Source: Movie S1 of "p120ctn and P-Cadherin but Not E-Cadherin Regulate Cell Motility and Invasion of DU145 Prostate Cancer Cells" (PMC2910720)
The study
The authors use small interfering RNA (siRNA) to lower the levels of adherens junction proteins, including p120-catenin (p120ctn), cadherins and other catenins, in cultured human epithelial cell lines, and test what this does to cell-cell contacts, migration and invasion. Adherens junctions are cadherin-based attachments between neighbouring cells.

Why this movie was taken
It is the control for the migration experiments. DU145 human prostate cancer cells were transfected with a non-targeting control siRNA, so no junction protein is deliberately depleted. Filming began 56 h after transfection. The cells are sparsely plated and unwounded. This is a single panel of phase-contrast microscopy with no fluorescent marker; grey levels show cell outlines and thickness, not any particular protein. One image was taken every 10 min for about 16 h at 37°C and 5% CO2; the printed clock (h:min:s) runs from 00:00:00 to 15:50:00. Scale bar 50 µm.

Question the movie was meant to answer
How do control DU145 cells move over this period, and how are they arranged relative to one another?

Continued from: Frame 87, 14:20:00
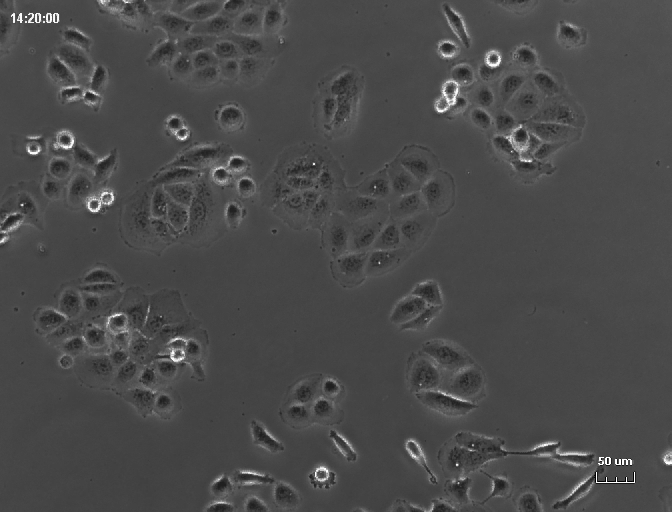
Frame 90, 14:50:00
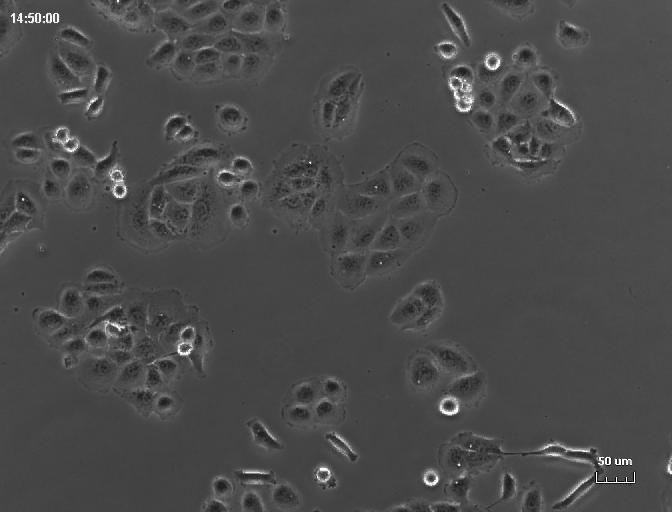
Some rounded cells end up beside groups rather than lost. The former lone cell's daughters, still spherical more than three hours after dividing, shift another 30 µm or so, until one lies against the tapered cell at the edge of the left-edge group. They were already travelling this way well before they reached that cell, so drift of a poorly attached pair is more likely than being reeled in; the neighbour may simply catch them.

In that group, the rounded cell splits by 14:50, confirming mitosis. The outlying sphere and its sister are two flat, abutting cells by 14:40. The lower-left island's interior sphere divides by 14:40 and respreads within its sheet, as does one in the upper-right island. At that island's inner edge the two rounded neighbours become three bodies by 14:30, so at least one has divided.

Other margins retract. A cell on the upper-right island's outer edge pulls in its lamella, and the elongated member of the four-cell group rounds within 10 min, perhaps entering mitosis, yet still touches a neighbour. The lower-edge spindle recoils about 40 µm toward its anchored tail and becomes a sphere, so that recoil may also be mitotic rounding.

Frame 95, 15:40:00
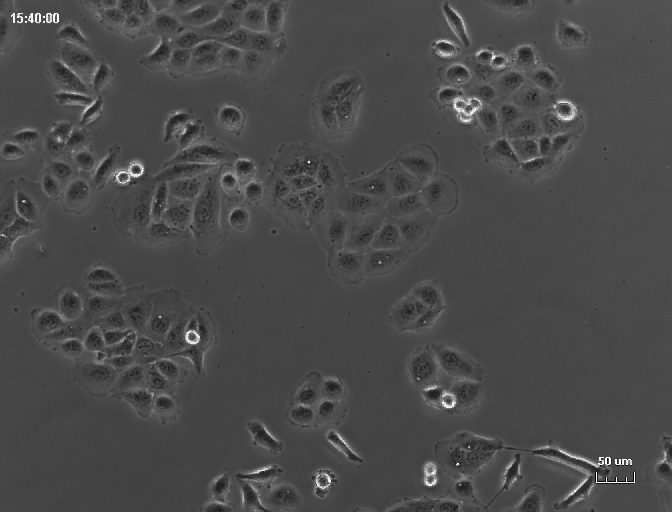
Late divisions again leave daughters beside their neighbours, the main way these groups grow. The rounded member of the four-cell group splits by 15:20, confirming mitosis, and one daughter is flattening against its neighbours by 15:40. The left-edge group's bright daughters respread between theirs, and those inside the lower-left island flatten without opening the sheet.

In the upper-right island, a sphere at the top margin divides by 15:00, gaps along the lower margin close, and the retracted outer-edge cell rounds by 15:20, so that retraction was probably mitotic entry. At its inner edge the two rounded neighbours have become about four bright bodies by 15:30, so two ordinary divisions side by side explain them better than a three-way split.

Near the lower edge, the spindle that recoiled into a sphere divides by 15:20, so its last recoil was mitotic rounding rather than a crawling step.

The former lone cell's daughters are still spherical more than four hours after dividing. The pair slows and pivots beside the tapered cell, which fits a weak tether, though it does not prove a junction. The central island barely moves: control cells mostly rearrange within groups, while sparse cells travel or shift more.

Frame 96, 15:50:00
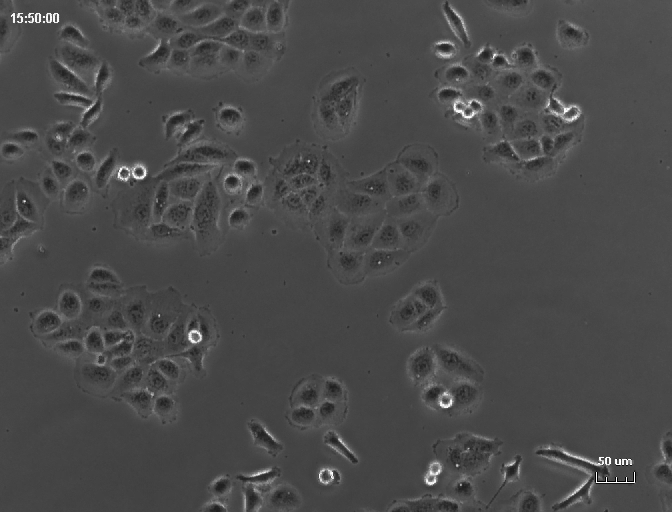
Contacts break and cells divide in the final 10 min much as before, which shows that group cohesion depends on the kind of contact. Near the lower right, the thread of about 45 µm that joined the long cell to the flat group disappears, while the long cell's body hardly shifts. A small adhesion probably failed and the thread was drawn in, but the cell's other attachments held it in place. The broad borders of the central island hold with almost no movement.

The rounded outer-edge cell of the upper-right island becomes two bodies, supporting mitosis, and both stay at the margin. The top-margin daughters flatten there, and one of the bright bodies at the inner edge begins to spread. In the four-cell group, one daughter spreads further while its sister stays round. A cell beside the clump left of centre rounds, perhaps entering mitosis.

The former lone cell's daughters pivot again, still spherical and paired. Overall, control DU145 cells mostly rearrange and divide within cohesive islands, while sparse cells move by stretch and recoil. That cohesion fits intact junctions, though phase contrast cannot show them.

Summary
DU145 islands behave as cohesive but plastic groups: neighbours share borders, free edges protrude, and contraction and division reshape the whole. From 00:00 to 15:50 the groups grow in two ways. Divisions recur throughout, and most daughters stay beside neighbours, even inside a sheet (lower-left island, 06:00–07:00). Groups also join: a small cluster meets the lower-left island by about 04:50, and the central island meets the flat cluster to its left at about 11:10–11:40 and stays joined. Mitotic rounding strains contacts, as in the topmost island (01:10–02:00) and the upper-right island (around 09:00), but respreading daughters largely close the gaps. In HeLa cells, mitosis weakens adhesion to the substrate and strengthens it to neighbours (PMC10104879), which would help daughters stay in place.

Sparse cells move differently. The tapered lone cell travels by stretch and recoil (steps at 01:20–01:40, 03:30 and 04:10). Its last snap, at 09:20–09:30, comes as it is already rounding, and it divides by about 11:10. Thin links often snap, as near the lower right by 15:50, whereas broad borders usually hold. This probably reflects myosin tension acting on adhesions of unequal strength; intact cadherin junctions would fit, but neither is visible here.

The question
The movie answers this clearly as a description, but only partly as biology. Control cells are mostly arranged in islands with closely abutting borders (00:00, 05:30, 10:30, 13:20, 15:50). They move mainly by spreading margins, re-packing, dividing and merging, with little net displacement of large islands and no general scattering. Cohesion is uneven: compact groups have gaps, and spindle-shaped sparse cells near the lower edge stay single or weakly linked. The lone cell shows jerky movement that changes direction (01:20–09:30).

One unlabelled field gives no speeds for the population and cannot show which junction proteins hold cells together. In the companion p120ctn-knockdown field far more cells lie singly and fewer tight islands are seen, but that is one field against one, and their cells may differ in number and starting arrangement.

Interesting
1. Below the central island, two abutting cells lose their border between 06:30 and 06:50, share one outline, round up at 12:40–12:50 and split into three by 13:30. The sphere is about 29 µm across, against 22–24 µm for many others, or nearly twice the volume. Fusion or late cytokinesis failure would both pool nuclei and centrosomes, and in heat-stressed cancer cells polyploid cells made in these ways divide in multipolar fashion more often than in two (PMC6721694). I am confident of the lost border and the three-way split, less so of the cause. Two upper-left cells may also have merged by 06:10, but the resulting large cell divided in two (11:50), and other large spheres, including the lone cell's, had no seen merger. Labelled histone, membrane and centrosomes would test it.

2. The lone cell's daughters remain spherical from about 11:10 to 15:50, while many others respread within about 30 min, and from 12:20 to 14:50 the pair shifts more than 100 µm, mostly in one direction. They are not alone: a bright sphere persists in the lower-left island for hours, and a solitary cell near the lower edge stays rounded, with small protrusions, almost throughout. Weak integrin adhesion, mitotic damage or early death are possible. The delay is clear, its cause unknown. Longer filming with adhesion and death reporters would separate these.

3. At 09:20 the lone cell hangs as a sphere between two threads of about 100 µm, and 10 min later only the lower anchorage has held. Mitotic rounding may itself have forced the release, so shape did not show which adhesion was stronger. This is one clear event. Paxillin imaging with traction force microscopy, with and without blocking mitotic entry, would test generality.

